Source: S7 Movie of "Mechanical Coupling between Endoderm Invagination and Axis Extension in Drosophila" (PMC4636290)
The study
The authors film gastrulating Drosophila embryos, track cells of the germband (the tissue that lengthens along the anteroposterior axis during germband extension, GBE) and measure how their apical shapes change, in normal embryos and in mutants lacking particular gastrulation movements. They ask whether forces from outside the germband act on it.

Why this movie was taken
It shows a mutant for folded gastrulation (fog), a gene needed for the apical constriction that leads to invagination of the posterior endoderm. The embryo carries ubi-DE-cad-GFP, an E-cadherin marker of cell junctions (white), so cell outlines are visible. It is a single-panel projection of a confocal z-stack, of the anterior part of the ventral side. In wild type this view is bisected by the ventral furrow, through which the mesoderm invaginates. It covers 0 to 30 min of GBE in 61 frames, about 30 s apart. The printed number (54 to 114) is a frame counter, not a clock. No scale bar; orientation is not stated for this file.

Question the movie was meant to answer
How do the cells and the surface of the germband change during the first 30 min of GBE in a fog mutant?

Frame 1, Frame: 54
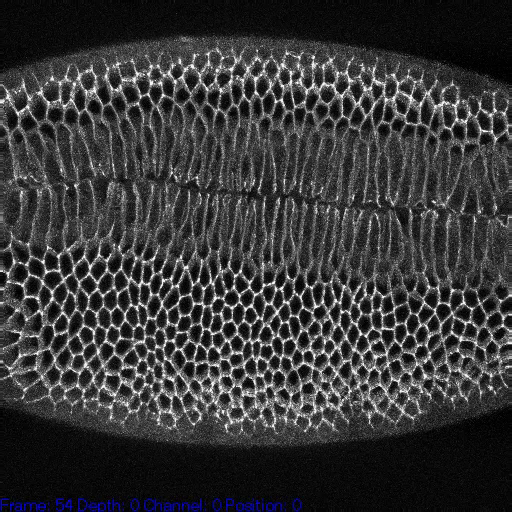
The germband is an epithelial sheet whose cells are joined by E-cadherin junctions. In wild type it narrows dorsoventrally and lengthens along the anteroposterior axis, largely by polarised cell intercalation: myosin II shrinks junctions between anteroposterior neighbours, and new contacts grow along the axis. The sheet may also be stretched from outside, as the mesoderm folds in ventrally and the posterior endoderm invaginates behind it. Fog is a secreted signal that triggers the Rho–myosin apical constriction driving endoderm invagination, so this mutant tests what the germband does when that posterior movement fails.

At the start of GBE, this embryo has already brought the two sides of its ventral epithelium together along a narrow midline cleft, so the mesoderm has probably largely internalised; other work shows that fog loss makes furrow formation less orderly without abolishing it. Cells flanking the cleft are drawn out strongly toward the midline, about one long cell deep on each side, consistent with dorsoventral stretching by the furrow. They are probably mesectoderm or remaining marginal mesoderm, which E-cadherin alone cannot distinguish. Farther laterally, the ectoderm keeps compact, polygonal apices, some slightly elongated dorsoventrally. The surface there is smooth, without obvious folds. One frame cannot show whether intercalation has begun.

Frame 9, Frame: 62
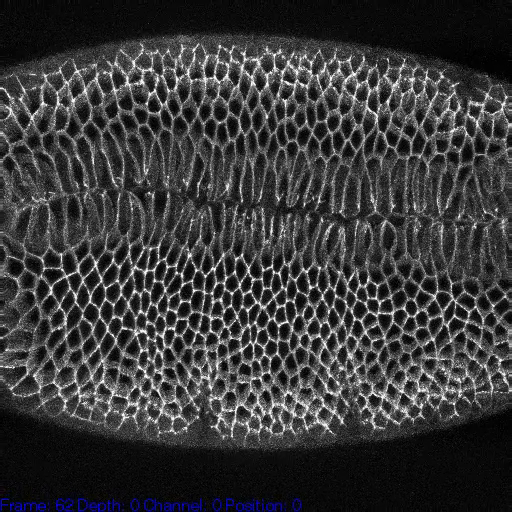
The ventral ectoderm is still moving toward the midline as the furrow closes. On one flank the sheet has rolled further into view, exposing about two more rows of compact cells. The long cells beside the cleft are shortening on both sides, and some now have rounded, bulging outlines. They may be relaxing as the furrow's pull declines, or tucking part of their length into the cleft; the projection cannot separate these. Several lateral cells next to them become more lozenge-shaped and dorsoventrally elongated, so the ectoderm is probably being stretched toward the midline.

The surface is no longer smooth. Two narrow notches running dorsoventrally deepen at the lateral margin of the other flank, while cells between them stay in focus, and a third opens on the first flank near the edge of view. They may be the start of transverse folds, perhaps from compression along the axis where posterior movement is impaired, but local contraction is also possible. Intercalation has barely started: only a few of nearly 600 cell contacts followed in the smooth areas were lost or gained in four minutes. One ectodermal area near the second notch has nevertheless begun to lengthen along the axis and narrow dorsoventrally, each by about 9%.

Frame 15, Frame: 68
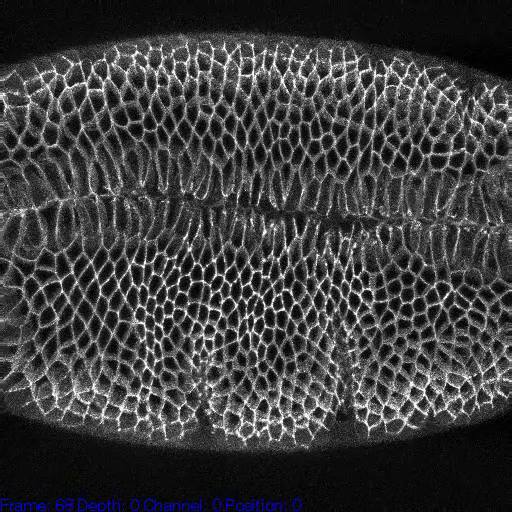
The ectoderm is now buckling. On one flank, both transverse notches have deepened steadily over about three minutes into dark grooves that reach further toward the midline, with cells on either side curving into them. In line with the grooves, cells are narrow along the anteroposterior axis and drawn out dorsoventrally, especially where the longer groove approaches the cleft. Progressive infolding fits a sheet compressed along its axis, as expected if the endoderm fails to make room behind it, but local contraction could also draw cells in. One groove might instead be the cephalic furrow, a normal fold, though it cannot account for both.

At the same time the germband has started to intercalate. Among cells that can be followed outside the grooves, contacts between anteroposterior neighbours are lost (9) and contacts between dorsoventral neighbours are gained (14), with almost none the other way. The ectoderm on either side of the two grooves lengthens along the axis by 8–10% and narrows dorsoventrally by 5–8%. Extension is therefore under way while the folds form, so it could itself supply the compression.

Ectoderm on both flanks keeps moving toward the midline and the long midline cells keep shortening. Lozenge-shaped cells keep their dorsoventral elongation but do not gain more. The cleft tightens in some stretches but gapes slightly opposite the longer groove.

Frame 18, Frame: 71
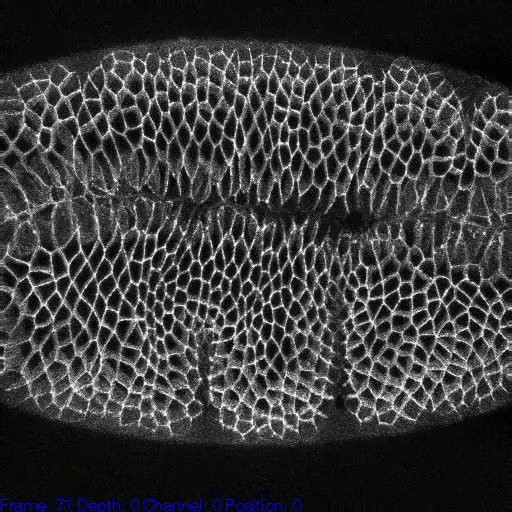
The ectoderm's buckling is clearly bilateral. On the first flank the longer groove extends toward the midline, its walls still lined by cells tipping out of view, and the shorter one deepens more modestly. On the opposite flank, notches now cut into the lateral margin in at least two places and one near the edge of view sharpens; the imaged depth shrank slightly in this interval, which exaggerates their sudden appearance. Several separate folds on both flanks fit axial compression of the sheet better than one local contraction. However, the longer groove roughly faces a new notch across the midline, so this pair could still be the cephalic furrow.

Between the folds the sheet goes on extending: on the first flank, ectoderm outside the two grooves lengthens along the axis by another 5–7% in 90 seconds, although few neighbour exchanges complete in so short a time.

Long midline cells shorten or tuck in further, and lozenge-shaped ectoderm cells now come close to the cleft, most strikingly midway along the second flank. Their dorsoventral elongation is held, whereas cells beyond the longer groove stay rounder. The cleft's ends look nearly sealed, but a dark pit has opened in line with the longer groove, perhaps where the fold hinders closure.

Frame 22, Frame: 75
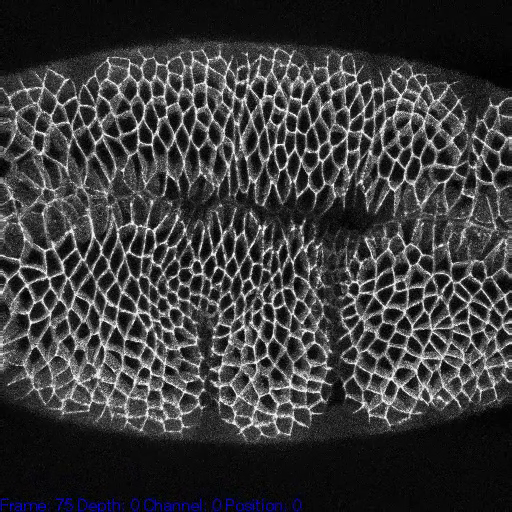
The longer fold now crosses its whole flank: over about two minutes its dark trough has widened and joined the pit in the midline cleft, and cells along its walls have faded out of focus as they tip inside. The pit itself gapes wider, strengthening the idea that folding disrupts closure there. The shorter fold advances only slightly, with a cluster of small, crowded cells ahead of its tip. On the opposite flank, two dorsoventral lines of narrowed cells become clearer, roughly facing the two grooves. Paired folds fit axial compression of the whole sheet better than a defect on one side.

The sheet is also converging and extending. Ectoderm on both sides of the longer fold lengthens along the axis by 8–11% in two minutes and narrows dorsoventrally by 4–6%, and new contacts form between dorsoventral neighbours (9) while anteroposterior neighbours part (3). Rolling of the surface would not produce such polarised exchange, so this is real local extension. Because cells intercalate on both sides of the longer fold, as germband and not head cells are expected to do, it is less likely to be the cephalic furrow, although its timing would not exclude that [PMC12527948].

Midline cells tuck further into the cleft on parts of both flanks, so furrow closure continues unevenly.

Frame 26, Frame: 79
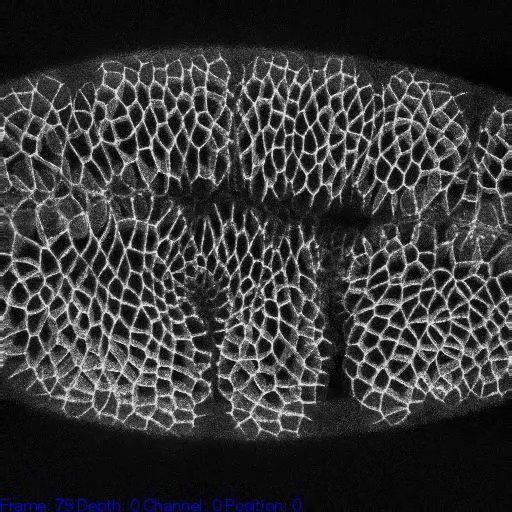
The ectoderm's second pair of folds is now deepening on both sides of the midline. The crowded small cells ahead of the shorter fold sink progressively into a dark pit, so the fold advances toward the cleft by taking in cells whose apices shrank beforehand, by about a sixth on average, while the surrounding surface cells grew. Shrunken apices before infolding could mean local constriction, but cells squeezed by axial compression or tilting inward would look similar; E-cadherin alone cannot decide. Constriction would have to occur without Fog signalling.

On the opposite flank, the line of narrowed cells roughly facing this fold opens into a groove that reaches the cleft. The longer fold changes little, and its presumed partner remains only a band of narrow cells, so folding is not simultaneous across the sheet.

Intercalation continues beside the folds. Among the lozenge-shaped cells beyond the shorter fold, columns that were a single cell wide are becoming staggered and partly two cells wide, and across the extending blocks ten contacts between anteroposterior neighbours are lost in these two minutes. The first flank's outer blocks lengthen along the axis by 8–11% and narrow by 7–8%. Extending tissue is thus feeding a surface that cannot lengthen. Some nearby midline cells become rounder, probably as tension relaxes or as they enter mitosis.

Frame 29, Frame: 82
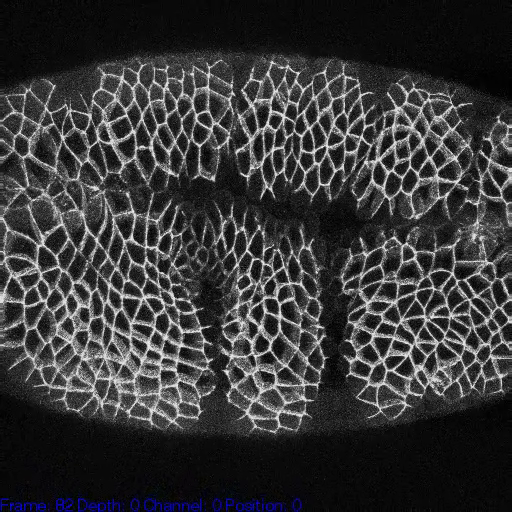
The ectoderm is folding deeper on both flanks. Over about 90 seconds, the shorter fold turns from a narrow slit into an open trough, and the small crowded cells between its tip and the cleft fade from view while still joined, so they are sinking as a sheet. The block of ectoderm between the two folds narrows along the axis as its border cells tip into both troughs. Its remaining surface cells are not contracting: they lengthen along the axis by about 11%, as if the ridge were being stretched over its crest, with hardly any neighbour exchange.

The facing groove on the opposite flank widens where it meets the cleft, and two other notches there deepen at the lateral margin. This spread over several sites still favours axial compression. The cleft also gapes more beside this groove as its bordering cells drop out of focus, perhaps drawn down by the folds, although loss of imaged depth contributes.

Outside the folds the germband keeps converging and extending, by 6–9% along the axis on the first flank, with several new contacts between dorsoventral neighbours. Folding and intercalation therefore run side by side, each surface block sending its added length into the troughs beside it or out of view.

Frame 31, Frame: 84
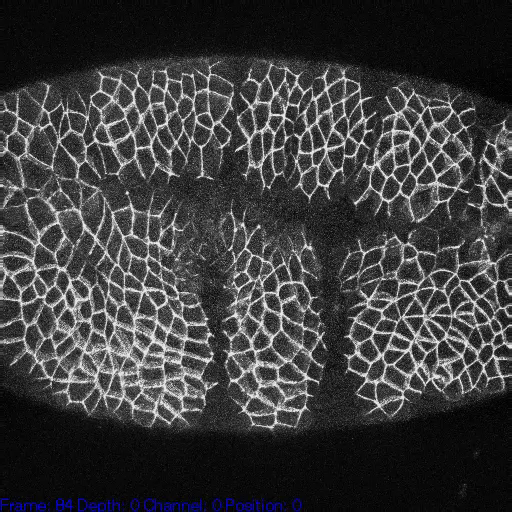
The ectoderm keeps buckling, and the fold pattern is becoming finer. Among the lozenge-shaped cells beyond the shorter fold, a small patch progressively loses its junction outlines over about a minute while its neighbours stay sharp, so a new shallow dip is probably starting there. On the opposite flank, a line of narrow cells within the block beyond the open groove also darkens, beginning to divide that block. New indentations inside blocks that had stayed smooth fit a sheet that is still under axial compression, though local contraction remains possible.

The shorter fold now appears open to the cleft as its last sunken cells fade. Deep cells along much of the cleft fade at the same time, so the projection has probably lost some depth; the apparent widening of cleft and folds is not all tissue movement, and this weakens the earlier reading that the cleft is gaping.

The outer blocks on the first flank still lengthen along the axis by about 4% and narrow by 3% in this minute, so convergence and extension continue, although no neighbour exchange can be confirmed over so short a time.

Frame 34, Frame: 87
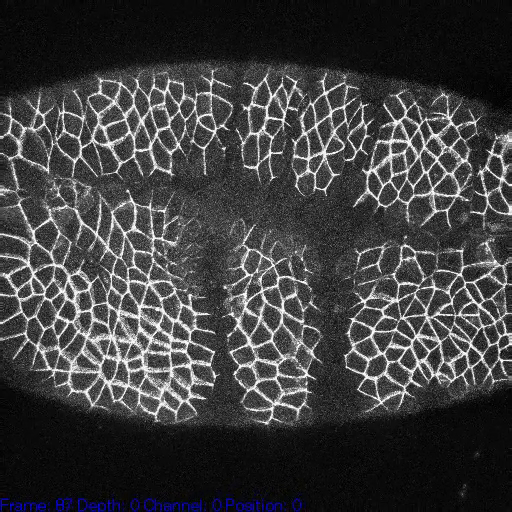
The ectoderm on the second flank is being divided into narrower folds. Over about 90 seconds, the line of narrow cells beyond the open groove goes from darkening to a clear dorsoventral furrow, splitting that block in two. On the other side of the same groove, another line of cells dims near the cleft, probably a further indentation beginning. Both the visible lateral margins and the deep cells have retreated slightly, so the projection is still losing depth, but that would not by itself carve lines between patches of sharp surface cells.

On the first flank, more cells along the shorter fold's outer wall tip inward near the midline. Farther laterally, cells at its lip are short dorsoventrally and lie across the fold edge, probably bent or drawn toward it. The small dip among the lozenge-shaped cells persists but barely grows.

Around that dip the block goes on converging and extending, by about 7% in each direction, and its cells, clearly elongated dorsoventrally when folding began, are now nearly isotropic. Subdivision of the sheet while it keeps extending continues to favour axial compression, without excluding local contraction.

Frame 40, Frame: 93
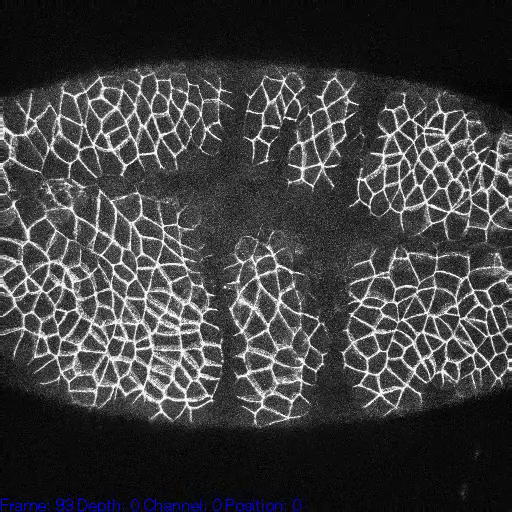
The ectoderm's folds are sorting into a few deep ones while some shallow dips flatten. Over about three minutes, the dip among the lozenge-shaped cells mostly regains its junction outlines, and the faint indentation in the second flank's outer block has not become a groove. This qualifies the earlier suggestion that the pattern was becoming steadily finer: the shallow dips were probably unstable, or partly a focus effect. Probably the established folds now absorb the excess sheet, relieving compression beside them.

The shorter fold's trough narrows as its outer lip advances, and stacked cells there lengthen along the axis while shortening dorsoventrally. That shape is not what uniform axial compression would give; the fold may be pulling or bending these cells, or they share in the block's axial extension. Their broad, blurred junctions suggest tilt. On the second flank, cells at the borders of the two small blocks sink further into their grooves.

Cells beyond the shorter fold move toward the midline while intercalating. Their block lengthens along the axis by about 11% and narrows by 10%, and in the outer blocks together 12 contacts between anteroposterior neighbours are lost and 9 between dorsoventral neighbours gained. Columns that were one cell wide when folding began are now two to three cells wide, so exchange has been sustained.

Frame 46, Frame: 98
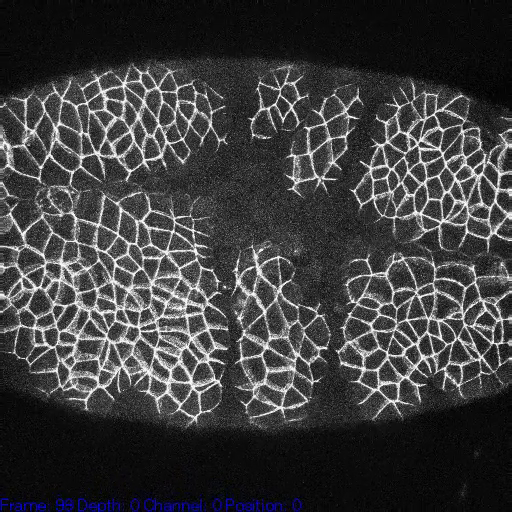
The ectoderm is still buckling, and new indentations now start at the lateral margins. In the first flank's outer block, beyond the shorter fold, the margin sinks progressively over about three minutes into a dark notch, with bordering cells left as open-ended outlines. A smaller notch sharpens in the block beyond the longer fold. So the established folds have probably not absorbed all the excess sheet, as I suggested earlier, although cells rolling toward the midline could contribute at the margin.

The established folds keep taking in cells. Along the shorter fold's outer wall near the cleft, a rounded cell is lost from view and narrow, stacked cells tip inward. On the second flank, the smaller block loses its inner cells, widening the groove beside it.

The excess is still being made. The first flank's outer blocks lengthen along the axis by 9–10% and narrow by 7–9%, with 15 contacts between anteroposterior neighbours lost and 8 between dorsoventral neighbours gained across both flanks' outer blocks. Near the new notch, wedge-shaped cells radiate around one small cell, like a rosette. Rosettes can mediate intercalation, but this one drifts toward the midline without clearly resolving, so it may reflect local crowding or constriction.

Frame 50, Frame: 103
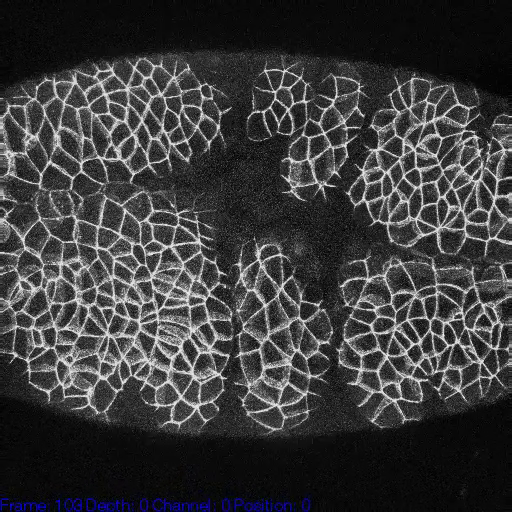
The ectoderm's established folds are tightening while their depth changes little. On the first flank, the lips of the shorter fold draw together until they almost touch midway along it. Beside it, the stacked outer-wall cells stay short dorsoventrally and keep broad, blurred junctions, so they are probably still tilted and crowded. Closing lips fit continued pressing of tissue into existing folds. On the second flank, a notch near the edge of view deepens into the lateral part of its block.

The inner cells of the small second-flank block, which I reported as lost, fade further and then return abruptly as margins on both sides also come back into view. That loss was probably largely focal depth, so it is weak evidence for groove widening.

Extension is slowing on the first flank: its outer blocks lengthen by only about 1–3% in two minutes, well below the roughly 3% per minute just before, while the second flank's still gain about 4%. A few polarised neighbour exchanges continue. By now the tracked first-flank blocks are about twice their starting length along the axis and a little over half their starting dorsoventral width. The marginal notch persists without cutting clearly inward, and the rosette-like cluster beside it keeps converging without clearly resolving.

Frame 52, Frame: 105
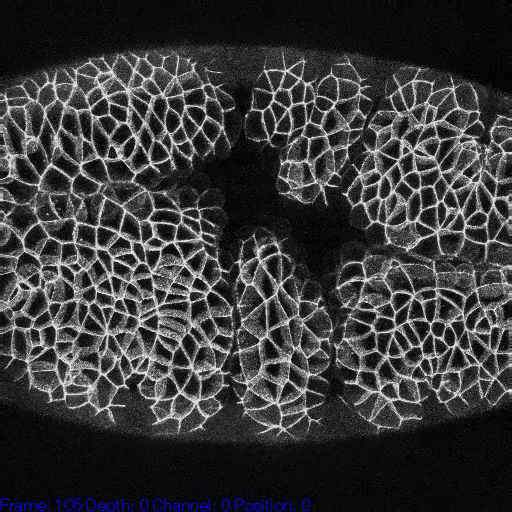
The ectoderm's fold pattern holds over this minute. The projection now reaches deeper, so cells along the fold and cleft walls reappear, many as faint, rounded outlines below the surface mesh. This shows that the sheet continues down into the folds rather than ending at their lips. The lips of the shorter fold remain almost touching, while the centre of the cleft, where the folds meet it, stays dark and empty even at this greater depth. My earlier doubt about the cleft's gaping therefore needs qualifying: a deep opening is really there, probably held open by the folds, although its exact width remains uncertain.

On the second flank, cells now bridge the two small blocks, so the boundary between them is shallow, not a complete split. On the first flank, the marginal notch narrows to a small pit as cells on both sides come into view, consistent with a local infold.

The stacked cells and rosette-like cluster largely keep their arrangement, with no clear intercalation.

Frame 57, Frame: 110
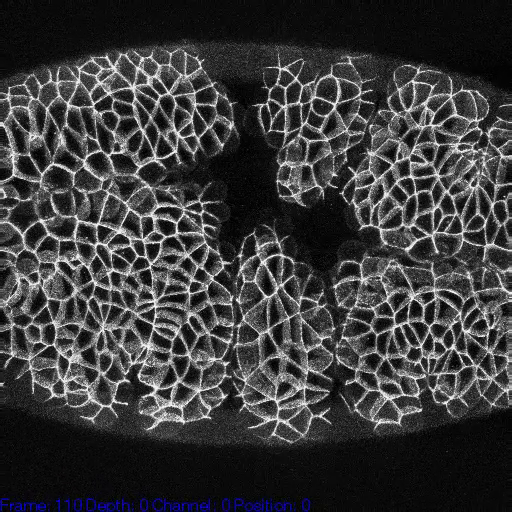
The ectoderm has nearly stopped extending on the first flank while the folds hold the centre of the cleft open. Over about two and a half minutes, its outer blocks no longer lengthen along the axis and keep moving toward the midline, the shorter fold's side by about half a cell. A few neighbour exchanges still complete, mostly anteroposterior neighbours parting and dorsoventral neighbours meeting. The second flank's larger blocks still lengthen by a few per cent.

The cleft's ends stay nearly sealed, with rounded midline cells along the seam; the end beyond the longer fold tightens slightly, whereas the other end does not close further. The dark opening where the folds meet persists and shrinks little. Furrow closure is therefore probably blocked locally, not stopped altogether. The rounder cells may be losing tension or entering mitosis; no division is visible.

Along the shorter fold's outer wall the stacked cells keep their short dorsoventral, long axial shape on average, and cells on the ridge between the folds keep theirs, slightly elongated dorsoventrally. Strain thus differs between fold walls and ridges, although tilt affects apparent shape. On the second flank, the open groove widens laterally as border cells of the small block tip out of view.

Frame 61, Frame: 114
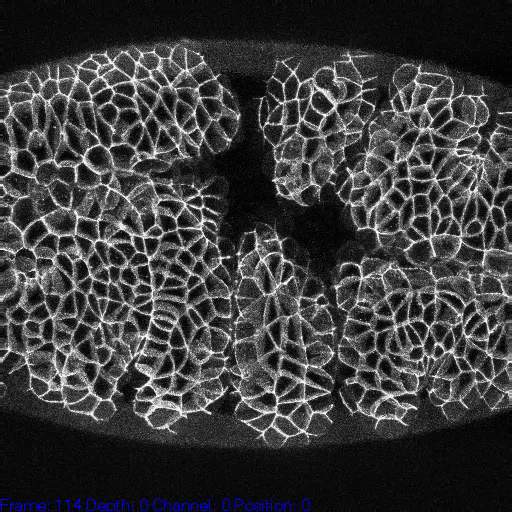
The ectoderm is organising another line of folding on the first flank. Over two minutes, initially jagged junctions align into a nearly continuous dorsoventral line from the marginal notch toward the cleft, with the stacked cells crowded along one side. The notch stays dark even as cells around it come into view. I earlier placed these cells on the shorter fold's outer wall, but they border this new line more closely, so it may better explain their tilt and shortening. The line may be an incipient fold from axial compression or a contractile cable; without a myosin marker, neither can be excluded.

In the second flank's small block, two rounded cells change outline abruptly, possibly through mitosis or overlap. The central cleft remains open. The rosette-like fan persists without clearly resolving, and the few neighbour exchanges that complete now have no consistent orientation, so polarised intercalation has largely faded from view.

After 30 minutes, the first flank's outer blocks have about doubled in length along the axis and halved in width, yet have shifted along the embryo by less than a cell. The germband has thus extended locally and been thrown into folds. This fits extension into tissue that is not drawn away posteriorly, although no force is measured here.

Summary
The germband is an epithelial sheet joined by E-cadherin junctions. Its polarised intercalation normally narrows and lengthens it, while neighbouring invaginations may also stretch it. In this fog mutant, the ventral cleft is already narrow at 0 min (frame 54), flanked by long dorsoventrally stretched cells, and the ectoderm is smooth. Transverse notches appear within about 2 min, are clear by 4 min (frame 62), become grooves by 7 min, and one crosses its flank by 10.5 min (frame 75). A second pair deepens from 12.5 to 15 min as sheets of cells sink. From about 4 min, cells also intercalate: anteroposterior neighbours part and dorsoventral neighbours meet. By about 25 min (frame 103), the first flank's outer blocks are about twice as long along the axis and roughly half as wide; extension then nearly stops there. Some shallow dips flatten by about 19.5 min, but marginal notches form by 22 min. By 30 min (frame 114), ridges and furrows divide the sheet, another line organises near a notch, and the cleft stays open where folds meet it, while its ends are nearly sealed. Imaged depth varies, so exact widths are uncertain.

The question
Largely answered. The smooth germband (frame 54) develops several transverse folds on both flanks (frames 68–84), still present at frame 114. Cells are first elongated dorsoventrally, probably through mesoderm pull (frames 62–75), then become nearly isotropic on the first flank's outer blocks by about 20 min. Meanwhile the sheet converges and extends. Tracked over 8.5 min (frames 62–79), the block beyond the shorter fold lost 21 of 212 contacts, all between anteroposterior neighbours, and gained 17 between dorsoventral neighbours. Most of its change in proportions comes from rearrangement, not cell shape. In the wild-type posterior-view movie, trunk patches also about double in length and halve in width, but stream posteriorly by many cell lengths; here they shift by less than one. The added length instead passes into folds or out of view. The folds therefore fit a germband that keeps extending without room posteriorly. The movie alone cannot show the cause: the posterior end is not seen and force is not measured. One fold pair may be the cephalic furrow, though intercalation on both sides of the longer fold makes this less likely.

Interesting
1. The ridge between the first flank's two folds behaves differently from the blocks around it: few neighbours exchange, its surviving surface cells about double in area by 22 min, mostly by axial lengthening, and its width hardly changes. Bending over the crest or pull from both troughs could stretch them. Confidence is high for the difference and low for the cause. Three-dimensional segmentation and laser cuts on the ridge could test it.

2. Cells ahead of the shorter fold shrink by about a sixth before sinking, while surrounding cells grow (frames 68–79). They may constrict without Fog signalling, or be squeezed or tilted. Confidence is moderate for the sequence and low for the cause. Myosin imaging and laser cuts across the fold could distinguish these.

3. The cleft stays open where folds meet it, while its ends are nearly sealed (frames 105–114). Folding may mechanically block sealing, or fog loss may impair mesoderm internalisation there. I am fairly sure of the opening and unsure of the cause. Mesoderm and mesectoderm markers, deeper imaging, and fog rescue restricted to the endoderm would test this.

4. A nearly straight junction line joins a marginal notch, bordered by short, stacked cells (frame 114). It may be an early fold or a myosin cable, perhaps at a parasegment boundary, where actomyosin is known to accumulate during extension [PMC9687003]. Confidence is moderate for alignment and low for identity. Myosin and Engrailed or Wingless reporters, plus laser ablation along the line, could test it.

